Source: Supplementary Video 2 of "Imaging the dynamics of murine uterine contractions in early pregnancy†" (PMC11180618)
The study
The authors remove whole uteri from mice carrying a tomato fluorescent reporter, pin them at the ovaries and cervix in a dish of PBS, film spontaneous movement under a fluorescence stereo microscope, and turn the videos into maps of contraction over space and time. They compare estrous cycle stages, early pregnancy and Lpar3 mutants.

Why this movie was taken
It shows the image analysis step on one non-pregnant diestrus horn, the same one as Supplementary Video 1. Colour shows tomato intensity: the authors read yellow as contracting and blue as relaxing tissue. Red lines are the upper and lower horn borders found by software after smoothing. Axes are in pixels; scale bar 1 mm. By the paper's convention, right is toward the cervix and left toward the oviduct. Original images were taken every 200 ms for 5 min; the title number is the original frame and the clock runs from 0 to about 4 min 59 s. No drug is named in the label, only PBS.

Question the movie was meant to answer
Can the horn's borders be followed over time, and how do its width and tomato intensity change along its length?

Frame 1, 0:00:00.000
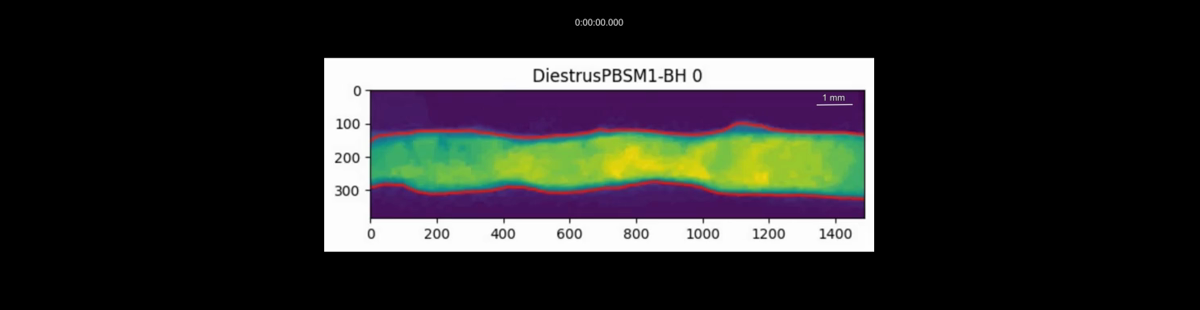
The mouse uterine horn is a muscular tube: an inner circular layer of smooth muscle narrows it, an outer longitudinal layer shortens it, and both surround the endometrium and lumen. From other work, uterine muscle contracts without nerve input: cells depolarise spontaneously, calcium enters through L-type channels and activates myosin, and gap junctions pass the excitation to neighbours. Ovarian hormones tune this activity, and diestrus is the progesterone-dominated stage of the cycle. Here the isolated horn, pinned in PBS, reveals what its own tissue does without blood supply or central input. Tomato is not a calcium sensor; its signal probably rises where contraction packs or thickens labelled tissue, so width offers a second, partly independent readout.

The horn begins unevenly shaped, roughly 1.3 to 2 mm wide. Tomato is strongest in a narrowed stretch just cervical to the middle, and a smaller waist toward the oviduct is also brighter than the wider tissue beside it, as expected if circular muscle there is shortened. The oviductal end is dimmer, suggesting relaxation by the authors' reading. However, a wide segment nearer the cervix is also bright, so intensity and narrowing do not match everywhere. One frame cannot separate active contraction from fixed differences in thickness, labelling or illumination; change over time must do that.

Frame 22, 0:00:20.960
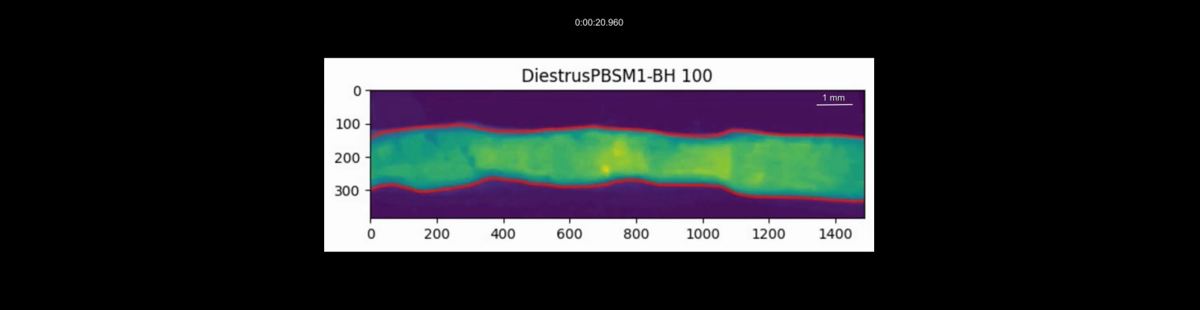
Contraction beside the cervical bulge starts to spread, and the wall then slides toward the oviduct. In the first 14 seconds or so, the bright, narrowed stretch extends its edge about 0.5 mm toward the cervix. The tissue it takes in narrows by 0.2 to 0.3 mm and brightens, while wall notches nearby hardly move. Circular muscle is therefore probably being recruited, and here width and tomato agree.

From about 14 seconds the map fades along nearly the whole length, but this is not falling tone. The map is stretched to each frame's brightest tissue, and the same horn's unscaled recording (Supplementary Video 1) shows average tomato steady within about 1% while the brightest mid-horn tissue gains about 5%. From about 12 seconds that spot and the wall notches in the oviductal two thirds shift 0.1 to 0.3 mm toward the oviduct, and the middle bends sideways. Longitudinal muscle nearer the oviduct may be pulling, or the narrowing cervical stretch, which lengthens by about 0.2 mm, may be pushing.

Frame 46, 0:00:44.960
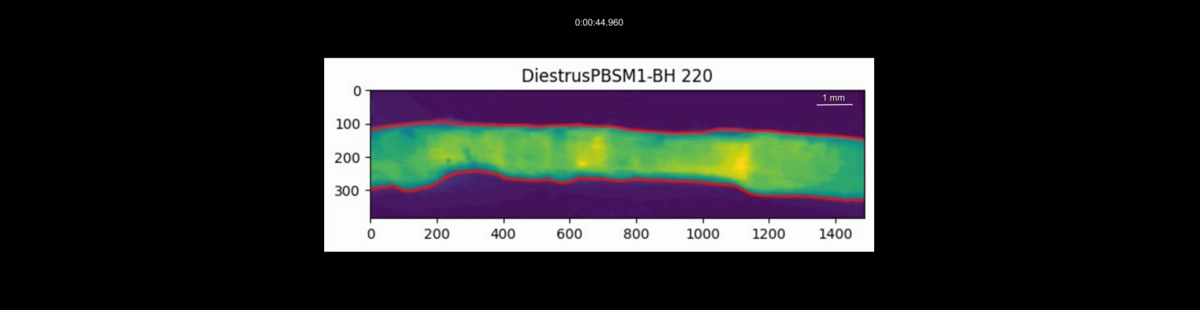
Circular contraction keeps spreading toward the cervix, while the oviductal waist is mostly carried along with its wall. From about 26 seconds, the edge of the cervical shoulder advances 0.3 to 0.5 mm even though the nearest wall notches move 0.2 to 0.4 mm the opposite way, and tissue it reaches narrows by about 0.2 mm. The front therefore recruits fresh muscle, probably by gap-junction coupling of circular cells.

The oviductal waist travels about 0.6 mm toward the oviduct, but notches along the upper border and the bright mid-horn spot move 0.55 to 0.7 mm with it. Tissue just ahead of the waist does brighten and narrow by about 0.15 mm, so contraction spreads there only modestly. A dark speck and streak beside it stay almost fixed as the wall slides by; they probably lie outside the moving wall.

The narrowed cervical stretch lengthens by another 0.2 mm or so, as a squeezed tube should if its volume changes little. That may push the wall toward the oviduct, and longitudinal pull may add to it. The far cervical end stays dim and wide.

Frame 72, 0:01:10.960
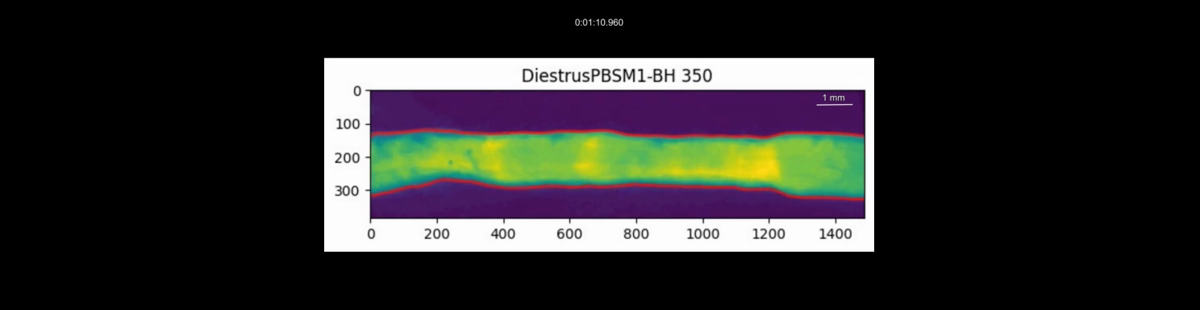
The contraction near the cervix keeps advancing: its bright, narrowed front moves another 0.75 mm or so toward the cervix, and tissue it reaches narrows by about 0.3 mm. The nearest mid-horn notch stays put, so recruitment of fresh circular muscle explains most of this. At roughly 0.03 mm/s, the front is far slower than electrical waves in the non-pregnant rat uterus, about 1.6 to 5.4 mm/s (PMC10973447), so repeated bursts probably recruit the muscle stepwise.

The oviductal waist also advances about 0.8 mm toward the oviduct, although the wall notches beside it now drift 0.1 to 0.2 mm back. Tissue it reaches narrows by about 0.3 mm, so here too circular muscle is newly recruited. The wide, dim pocket ahead narrows, leaving a smoother outline.

Cervical to this waist, a new band brightens from about 58 seconds with little narrowing, perhaps because longitudinal muscle bunches the wall. The wider brightening after about 62 seconds is mostly rescaling of the map as the brightest cervical tissue fades; unscaled tomato (Supplementary Video 1) stays nearly level, so it gives no sign of rising tone.

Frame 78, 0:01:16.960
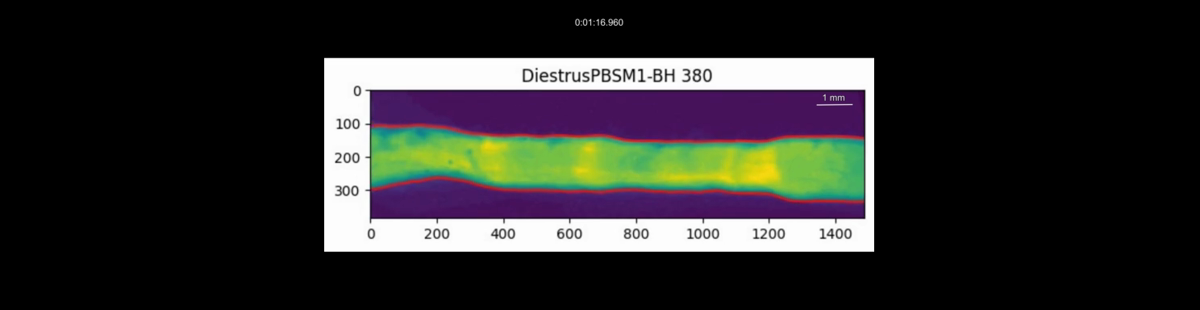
The contraction near the cervix stops advancing but holds its force. Over the preceding seconds its front crossed new tissue; now the bright edge stays within about 0.1 mm, the narrowed muscle keeps its width, and the bulge ahead remains wide. Excitation has probably stopped recruiting new circular muscle, perhaps because the cells ahead are weakly coupled or refractory, while those already active keep their myosin working. Just behind the front, tomato fades slightly in a narrow strip and leaves a thin bright band on its oviductal side. This may be early local relaxation, but the strip does not clearly widen.

The oviductal part swings sideways by about 0.2 mm while the rest moves about 0.1 mm the opposite way, so the horn bends again. Uneven longitudinal pull across the tube is a likely cause, though buckling of the lengthened cervical stretch between the pins could add to it. The lower-border waist shifts about 0.2 mm further toward the oviduct while the wall notches hardly move, but with little narrowing, so bending may account for much of this step rather than a continuing circular wave.

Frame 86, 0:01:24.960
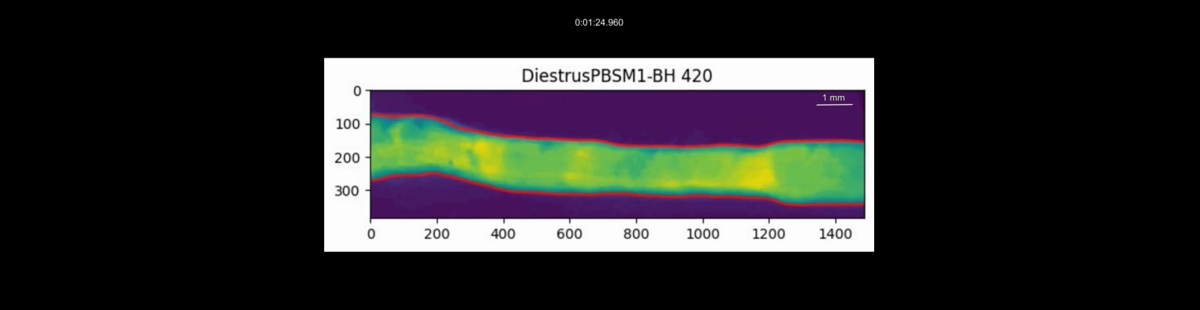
The muscle behind the stalled cervical front is probably starting to let go, while the front itself still holds. The thin bright band on the oviductal side of that front disappears by about 80 seconds, and tomato stays lower there, supporting the early relaxation suggested before. The horn does not widen, so circular fibres may remain short while longitudinal bunching eases; focus change is another possibility. The front's edge slips slightly toward the oviduct, but the mid-horn spot moves about 0.1 mm the same way as it fades, suggesting displaced tissue rather than a reversing wave.

The oviductal part swings about 0.3 mm further sideways, fastest after about 82 seconds, and the rest moves about 0.15 mm the opposite way. Uneven longitudinal pull or buckling probably sharpens this bend, where the newer bright band persists. The oviductal waist widens by roughly 0.1 mm, consistent with circular relaxation, although its tomato does not fall with it and width measured obliquely across the bend exaggerates the change.

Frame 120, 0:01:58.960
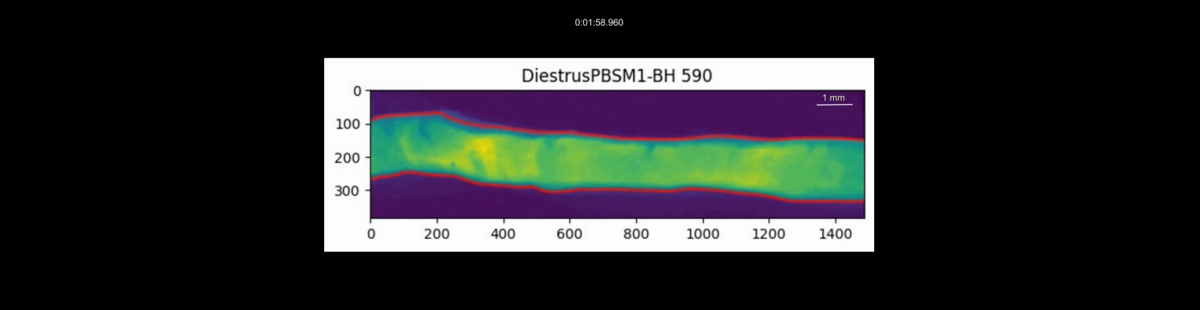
The held contraction near the cervix eases, while new contraction starts toward the cervix from the oviductal part. At the stalled front, tomato fades most clearly from about 96 to 108 seconds; its sharp shoulder becomes a gentler slope and the tissue behind it widens slightly. This supports circular relaxation more strongly than before, probably as calcium falls and myosin activity declines.

From about 105 seconds, the bright band in the oviductal part spreads roughly 0.9 mm toward the cervix, ending in a sharp edge with a small notch in the wall. Until about 113 seconds the wall notches near it move less than 0.1 mm, so this part is new recruitment. Afterwards the wall slides 0.2 to 0.3 mm the same way while the edge gains about 0.5 mm, so recruitment continues on top of carried tissue.

The bend deepens until about 102–108 seconds, then quickly unwinds, probably because uneven longitudinal pull releases. The far oviductal tip dims and appears narrower, but the software border cuts inside a faint margin there, so its tone is uncertain.

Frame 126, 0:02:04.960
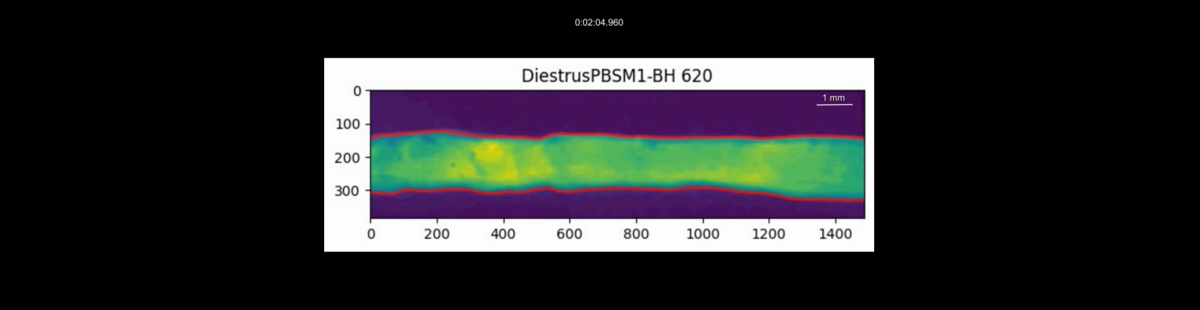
A ring-like contraction now advances toward the cervix, and circular muscle is clearly taking part. The bright front moves steadily about 0.4 mm in six seconds, while the wall notches around it shift only about 0.1 mm. Both borders draw inward at the front, narrowing the tissue it reaches by about 0.1 mm and leaving a waist. Fresh recruitment therefore dominates, more clearly than in the last part of the earlier advance, although some local stretch beside the front cannot be excluded. Behind it, the brightest spot moves about 0.2 mm the same way, and the wall around it moves by a similar amount, so that shift is mostly carried tissue rather than a peak of activity following the front.

The oviductal part meanwhile swings back by roughly 0.5 mm, almost straightening the horn, probably as uneven longitudinal pull eases. Its bright ridge and dark markings change shape, so some tomato changes there likely reflect rotation. Near the cervix, the wide end and bright shoulder hardly change, so the new wave has not reached them.

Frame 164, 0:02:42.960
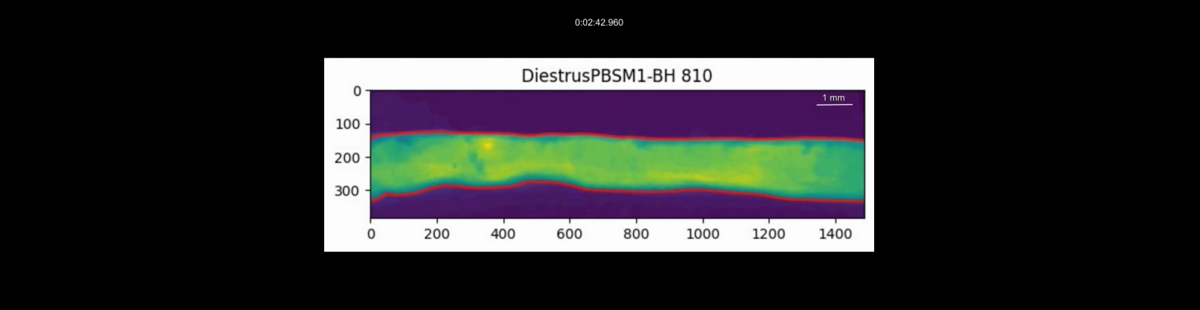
The ring contraction moving toward the cervix slows and stalls, then loses its sharp front. Its bright edge gains only about 0.5 mm by roughly 150 seconds and then stays near one place. As with the earlier cervical front, recruitment probably fails ahead, perhaps at weakly coupled or refractory muscle. The muscle already active keeps tightening: the waist narrows by a further 0.1 mm by about 150 seconds and stays there. Tomato in the ring nevertheless falls by about 5% over the next ten seconds, so brightness and circular shortening part company.

From about 150 seconds, the narrowest point moves about 0.5 mm back toward the oviduct, while the wall beside it moves 0.2 mm or less. This could be renewed circular activity there, but the waist is broad and the horn is unbending, so a reversed wave is uncertain. The wall near the oviductal tip slides about 0.6 mm toward the oviduct, stretching the tissue up to the bright spot.

The map also brightens more widely after 150 seconds, but mostly because its brightest spot has dimmed and the display is rescaled; unscaled tomato (Supplementary Video 1) does not rise.

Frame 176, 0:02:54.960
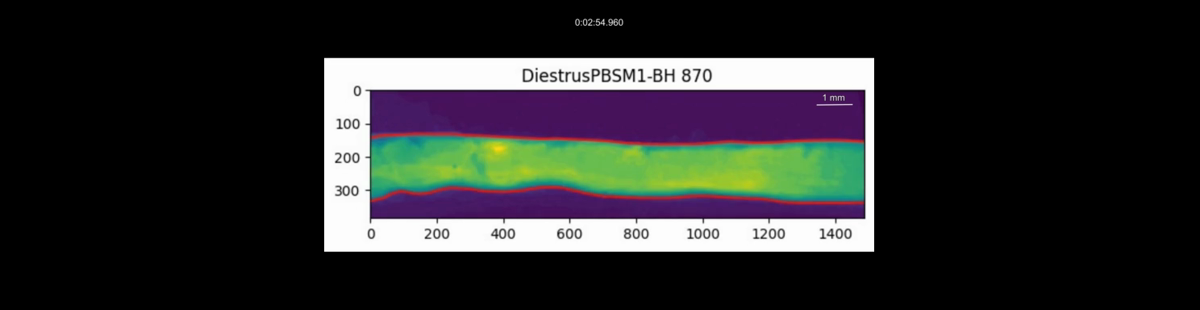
The oviductal half of the wall slides back toward the cervix, and little new contraction travels through it. The small waist near the tip moves cervically, but the notch in the wall there moves almost 0.4 mm too, and the bright focus about 0.3 mm, so this is mostly carried tissue. Measured on the same pieces of wall, widths near the tip change by only about 0.05 mm. The deeper waist moves about 0.35 mm, more than the 0.1 to 0.2 mm of wall beside it, but it is widening by nearly 0.1 mm, consistent with the stalled ring slowly relaxing from its oviductal side rather than a new wave.

A second, small focus brightens mid-horn from about 165 seconds, beside a dark notch at the upper border. It does not pinch the tube, suggesting a local patch of contraction or a wall fold. The mid-horn also shifts sideways by about 0.2 mm. The stretch from that notch to the cervical end shortens by about 0.1 mm, so longitudinal muscle there may be starting to pull, although a sliding pin could also contribute.

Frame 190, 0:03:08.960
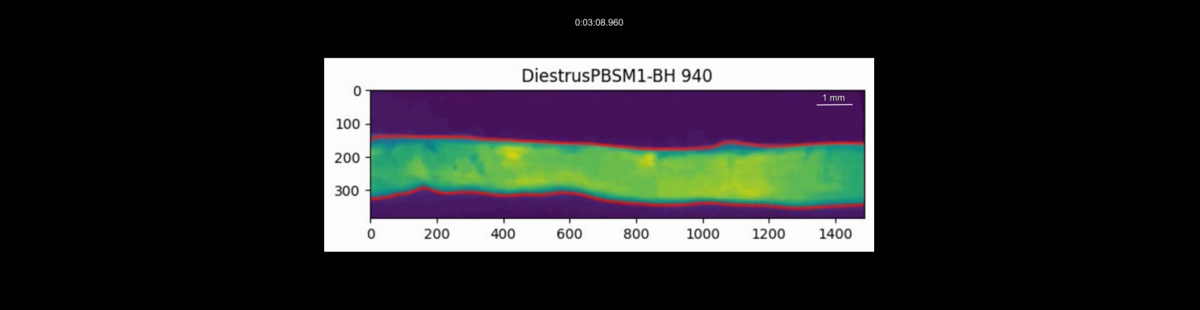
Longitudinal contraction in the cervical half now probably pulls the wall toward the cervix, while circular muscle tightens near the oviductal tip. The mid-horn focus and its dark notch move about 0.3 mm cervically, yet marks at the far cervical end stay in place, so the wall between shortens by about 0.35 mm, or 7%. Tissue in the bulge widens by about 0.1 mm and brightens by a few percent, and the upper border humps outward, as expected when a tube shortens along its length and its wall bunches. The bright focus in the oviductal half drifts on by about 0.35 mm, carried with this wall.

The small waist near the tip moves about 0.7 mm, twice as far as the notch in its own wall. That tissue narrows by roughly 0.2 mm, most sharply after about 185 seconds, and brightens locally, so circular recruitment is real here, at about 0.025 mm/s relative to the wall. The deeper waist keeps widening slightly, so activity probably wanes there. The brief dimming of the map near 180 seconds is rescaling, as unscaled tomato (Supplementary Video 1) shows no such dip.

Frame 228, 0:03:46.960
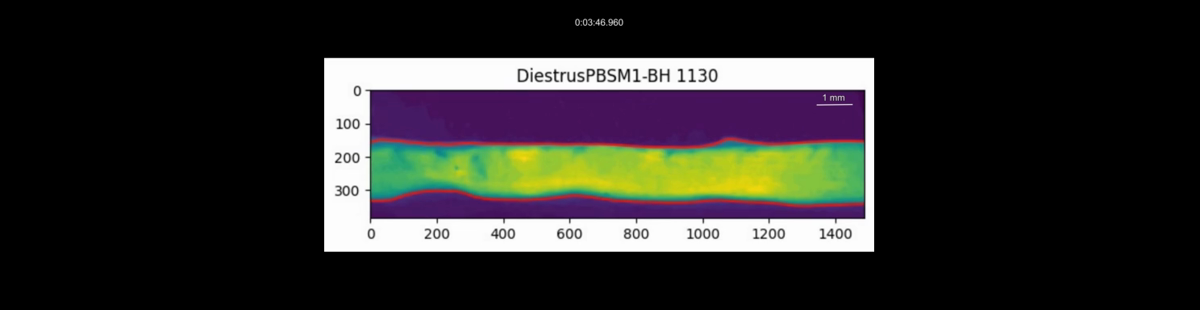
Contraction near the oviductal tip changes character: the muscle it recruits now stays short, so a narrow ring grows into a longer constricted segment. The cervical edge of the waist advances about 0.75 mm, mostly between 196 and 220 seconds, then stops, while its oviductal edge barely moves. The notch in that wall shifts only about 0.3 mm, and tissue beyond it narrows by about 0.25 mm as the edge passes, so most of the spread is fresh recruitment. It runs at roughly 0.03 mm/s while it lasts.

The cervical half meanwhile continues to shorten until about 202 seconds, by a further 0.2 mm or so, and its hump grows; it then lengthens slightly again as the horn straightens at about 208–214 seconds. Both bright foci are carried 0.2 to 0.3 mm cervically, mostly before 202 seconds. This is probably longitudinal contraction that is then partly released.

The map brightens by about 10% across most of the horn, but chiefly because it is rescaled as the brightest focus fades. Unscaled tomato (Supplementary Video 1) rises only about 1 to 2% in the middle and cervical parts, too little to show strong tone. The extreme oviductal tip stays dim and wide.

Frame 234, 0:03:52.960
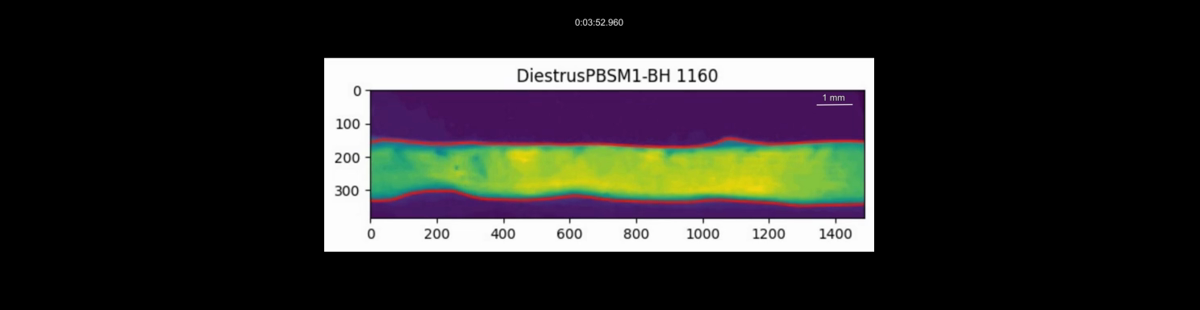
The horn holds its contraction almost unchanged, and the constricted segment near the oviductal tip has stopped spreading toward the cervix. Its cervical edge, which had been creeping forward, slips back by roughly 0.1 mm, while the oviductal edge and the notch in its wall stay in place. Circular muscle there probably no longer recruits cells ahead, as at the two earlier stalled fronts, while the cells already active remain short. Tissue at the cervical edge widens by only about 0.05 mm, so relaxation is just beginning there.

Elsewhere, the deeper waist, both bright foci and the hump over the cervical bulge hardly move, and tomato stays level. With so little bending or sideways movement, this looks like steady tone held between the pins, perhaps by continued calcium entry or slowly cycling myosin, although brightness alone cannot show force.

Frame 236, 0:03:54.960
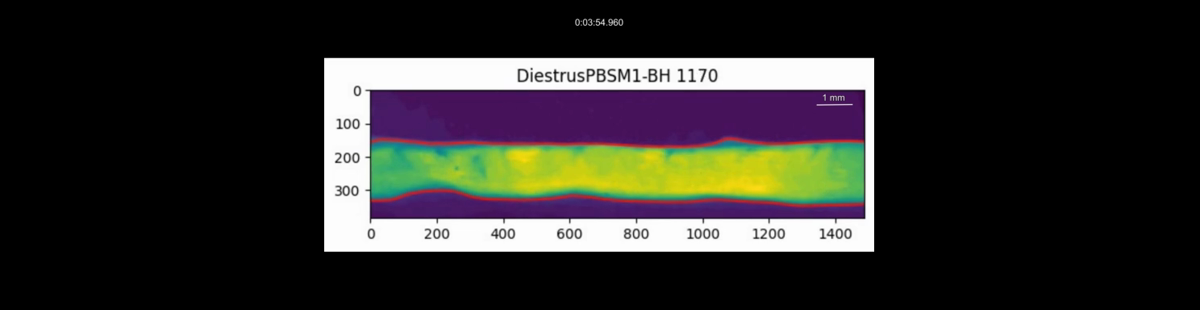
The horn keeps its held contraction, with no sign of a further rise in tone. Both borders, the bright foci, the wall notches and the hump over the bulge stay in place, and the constricted segment near the oviductal tip keeps its width. The map brightens slightly, but by about the same fraction all along the horn, and the unscaled recording (Supplementary Video 1) shows tomato level within about half a percent. The change is therefore the display being rescaled, not muscle gaining tension.

With no narrowing and no moving front, no new circular muscle is being recruited. The cells already active simply stay short over these two seconds, as slowly cycling myosin in smooth muscle would allow; force itself is not measured here.

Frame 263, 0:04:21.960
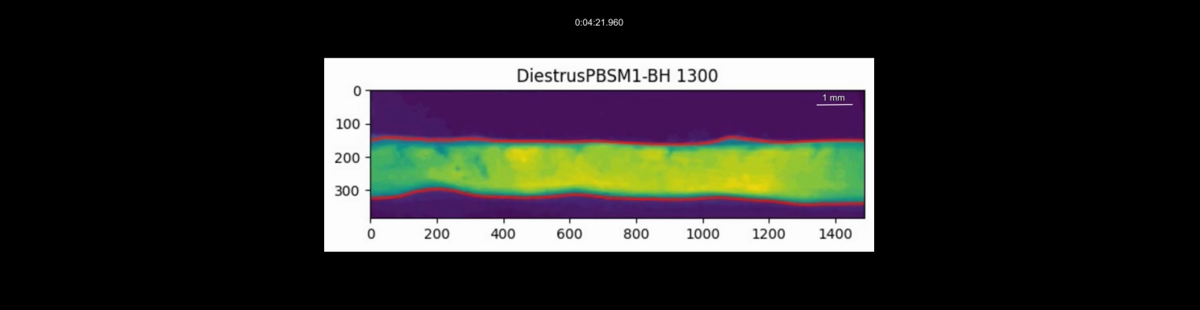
The constricted segment near the oviductal tip slowly reopens from both ends, while the rest of the horn keeps its shape. Its cervical edge draws back about 0.2 mm toward the oviduct and its oviductal edge about 0.2 mm toward the cervix, while the notch in its wall moves less than 0.1 mm. Its tissue widens by 0.05 to 0.1 mm. Circular muscle at the margins is therefore probably the first to relax, as calcium falls and myosin activity declines, while the centre stays short. At this pace the change takes most of half a minute, slower than the segment's spread.

The mid-horn and cervical bulge keep their width, foci and hump. Tomato appears to dim, recover and dim again there, but these swings affect the whole map and are absent from the unscaled recording (Supplementary Video 1), where tomato stays level to within about 1%. They therefore say nothing about tone. No new front appears.

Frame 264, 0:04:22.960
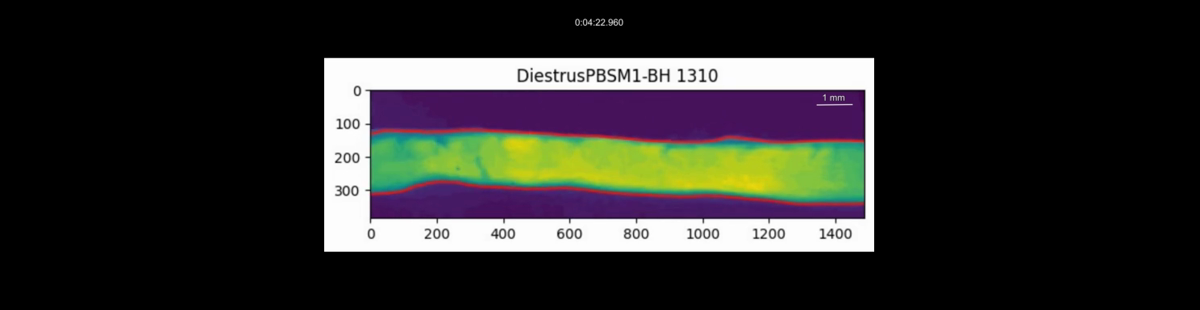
The oviductal two-thirds of the horn suddenly swings 0.2 to 0.3 mm sideways while the cervical end stays still. The muscle is not starting a new circular contraction: the constricted segment widens slightly, by about 0.05 mm, and the bright focus moves with the wall, shifting little along it. Because the analysed images refresh every two seconds, the swing averages about 0.13 mm/s, still quicker than the earlier fronts. Uneven longitudinal pull, or sudden release of stored tension, probably bends the tube, although a slipping pin or disturbed bath could do the same. Tomato stays level, so the movement brings no sign of changed tone.

The dark speck and streak near the oviductal waist stay in place as the borders, wall notches and focus sweep past. This fits their earlier failure to follow the wall along the tube, and they most likely lie outside the tissue, as debris would. The wall notches and foci are safer landmarks.

